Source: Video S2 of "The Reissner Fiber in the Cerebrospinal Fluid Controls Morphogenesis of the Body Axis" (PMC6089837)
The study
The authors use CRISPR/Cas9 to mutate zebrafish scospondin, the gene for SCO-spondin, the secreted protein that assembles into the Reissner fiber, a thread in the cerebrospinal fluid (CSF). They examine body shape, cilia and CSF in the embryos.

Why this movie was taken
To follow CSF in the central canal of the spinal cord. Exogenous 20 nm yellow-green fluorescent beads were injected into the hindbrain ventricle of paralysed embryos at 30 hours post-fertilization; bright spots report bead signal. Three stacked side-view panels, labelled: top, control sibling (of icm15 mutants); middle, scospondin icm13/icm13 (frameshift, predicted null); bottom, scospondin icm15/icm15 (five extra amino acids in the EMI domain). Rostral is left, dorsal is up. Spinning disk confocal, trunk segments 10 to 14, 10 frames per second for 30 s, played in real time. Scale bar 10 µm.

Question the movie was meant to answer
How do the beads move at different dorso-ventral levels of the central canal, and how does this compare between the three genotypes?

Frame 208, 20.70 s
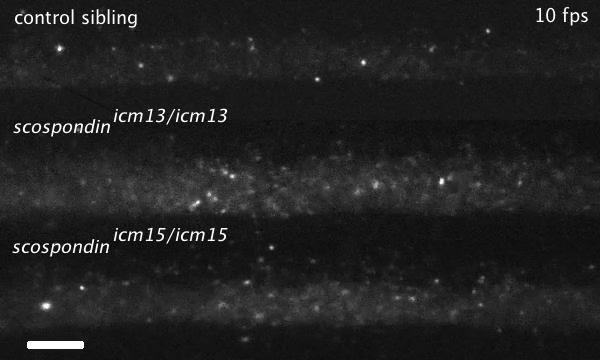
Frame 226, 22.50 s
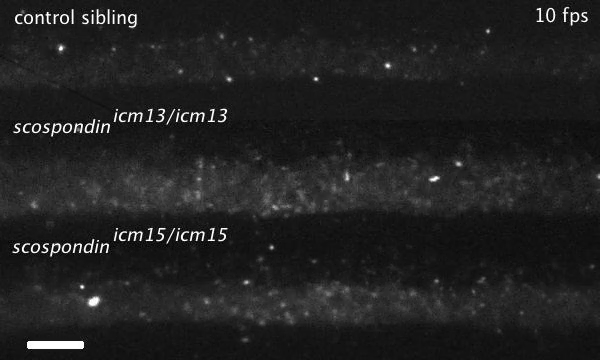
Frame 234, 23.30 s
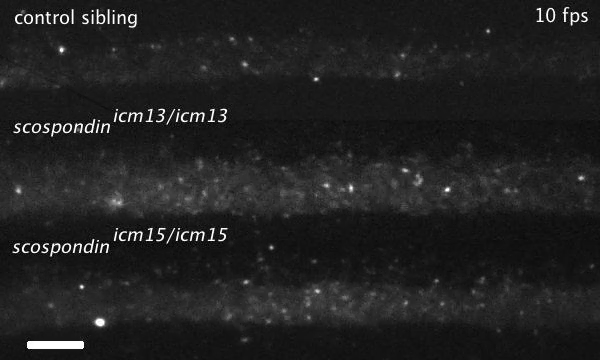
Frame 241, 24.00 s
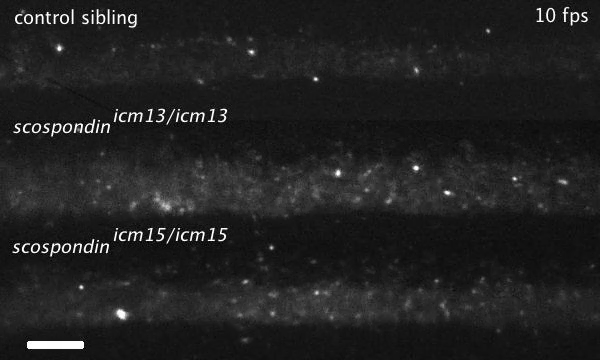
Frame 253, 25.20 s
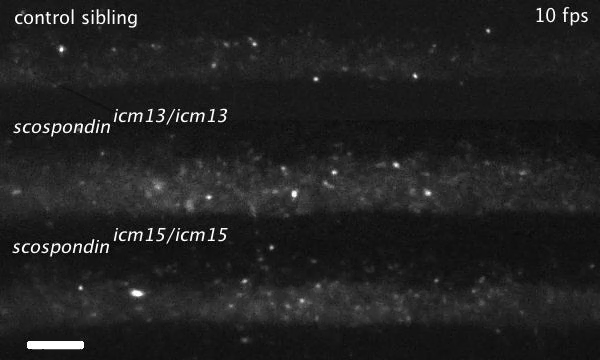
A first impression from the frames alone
Aggregate loops for 12 s within a short stretch of canal instead of travelling along it. Seen: the aggregate enters along the floor near 17.6 s and cycles between floor and mid/dorsal canal until 29.9 s. It turns tailward and headward several times within an axial window of roughly 20 µm. It ends near the axial level of the attached dorsal spot, which it also reached near 26.8 s. Runs of 5-8 µm/s in one direction would have carried it several tens of micrometres. Inference: either chance switching between streams keeps cancelling its progress, or a persistent local recirculation cell (a patch of ciliated cells, or a change in canal shape) holds it. Smaller icm15 spots also often sit in this same rostral stretch. A semi-closed cell would retain CSF signals locally, beyond simple two-stream shear. Known: local ciliary vortices are plausible in this canal. One particle cannot separate the two options.

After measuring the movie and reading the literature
Bead clump circles locally between opposing fluid streams
In the spinal canal of one mutant fish embryo, a bright clump of beads circles for 12 seconds between the tailward flow along the floor and the headward flow above it, but beads in the normal sibling also turn back and forth locally, and local swirls are already described for this canal.

What cannot be settled comes first: the test that would decide, a minutes-long flow map with cilia imaged at the same spot, is not in this file, and a simple uniform two-stream flow fitted on one half of the track predicts the other half poorly (R2 0.55 and 0.12; 0.75 and 0.28 after correcting the sloping floor; net travel wrong each time).

Fluid in the spinal central canal of a 30-hour zebrafish embryo runs tailward along the floor and headward above it. One bright bead clump in one icm15 embryo circles instead of travelling. That is real: it enters along the floor at 17.5 s and loops to the end, covering 71 µm for a net gain of 14 µm, and after 22 s stays within 12.3 µm (frames). Its loops do not share one place: turns spread from 9 to 26 µm. Small spots do not gather there.

Its speed follows its height: +5.6 µm/s near the floor, -5.9 µm/s high up. Random crossing between such streams confines particles this well often: 31-50% of surrogates that reuse its height statistics, and 32-62% of an independent model at the same stream speed. So no trap is required for 12 s of confinement. Why it changes stream is untested.

Turning back and forth is not confined to the mutant. Two or more axial reversals occur in 5 of 8 control tracks, 4 of 9 icm13 tracks and 3 of 4 icm15 tracks, the clump included, with one embryo each and fragments that may share a bead. Against my reading, the clump is faster and reverses more often than any control track (5.6 against at most 3.4 per 10 s), so the narrower control ranges partly reflect slower beads. One particle cannot show that genotype matters.

A fixed swirl is not excluded. Ordinary small beads sink at 12-16 µm and tend to rise at 20-24 µm, as the clump later did, but 7% of arbitrary shifts match as well, and at 8-12 µm they disagree. The poor transfer between halves would also fit flow that varies along the canal, or unseen lateral motion: the clump repeatedly fades out of focus.

The source paper plots the two streams and axial speeds, not looping, and its text has no mention of vortices. PMC6989091 describes recirculation regions with the same beads at the same stage and derives them from patchy cilia; PMC6143598 reports local vortices. What is left as new is a single example in icm15. I score it as known.

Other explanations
1. A persistent local recirculation cell at this site contributes (about 35%; overlaps with the best explanation). For: the clump mostly sinks at 14-18 µm and rises at 18-27 µm, though looping in shear itself produces part of this; small beads at mid-height sink at 12-16 µm (-1.5±0.5 µm/s) and tend to rise at 20-24 µm (+0.9±0.6); uniform shear transfers poorly between halves; early and late small-bead maps agree at r=0.67 here, 0.37 over 8-100 µm. Against: spatial-shift test r=0.46, 7% of shifts do as well; small beads tend to rise at 8-12 µm where the clump once sank; turning points spread; box flow maps show no clear reproducible closed pattern. Suggestive, not significant.
2. Effect specific to icm15: about 5%. 5 of 8 control tracks reverse repeatedly; n=1 embryo per genotype, so the comparison has no power. The higher reversal rate of this one particle is unexplained but is one particle.
3. Tracking or identity error, or splicing: about 5%. Brightest object in the panel, largest step 2.6 µm per frame; identity least certain near 19.6 s and after 28 s.
4. Tether or adhesion: about 3%. It covers 71 µm of axial path at stream speed.

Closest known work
Nearest: PMC6989091 (eLife 2020; opened at keyword passages). 20 nm beads in the 30 hpf central canal show 'a few regions of recirculation, commonly referred to as vortices' (Fig 1B, Video 1); its model makes vortices between ciliated spots or neighbours of different beat frequency; transport is treated as coupled flow and diffusion. It uses icm15 for canal diameter (no difference) and cites this source paper for scospondin flow profiles. It also filters out big aggregates and notes that one particle may be counted several times if it changes height. Same: stage, tracer, canal, phenomenon. Differs: in the passages read, no residence or looping of one aggregate in icm15.
PMC6143598 (Nat Commun 2018; opened at keyword passages): beads and endogenous particles show 'complex dynamics with local vortices'. Same phenomenon, other question.
PMC10617989 (opened, no match for vortices).
Left as new: only a single 12-s example in a scospondin icm15 embryo.

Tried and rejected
Box-wise cross-correlation: recovers the two streams, too noisy for vertical flow. Small-bead vertical map against aggregate with shift null: 7%, not significant; power check weak, since the aggregate's own first-half map predicts its second half only at r=0.52, 33 points. Enrichment of small spots: not found. Uniform shear out of sample: poor transfer, better after floor-slope correction. My earlier wording that control beads loop as tightly is narrowed: they are slower, so range alone is not a fair comparison. Drift and duplicates: not found. A guessed PMC id opened an unrelated paper and was not used.

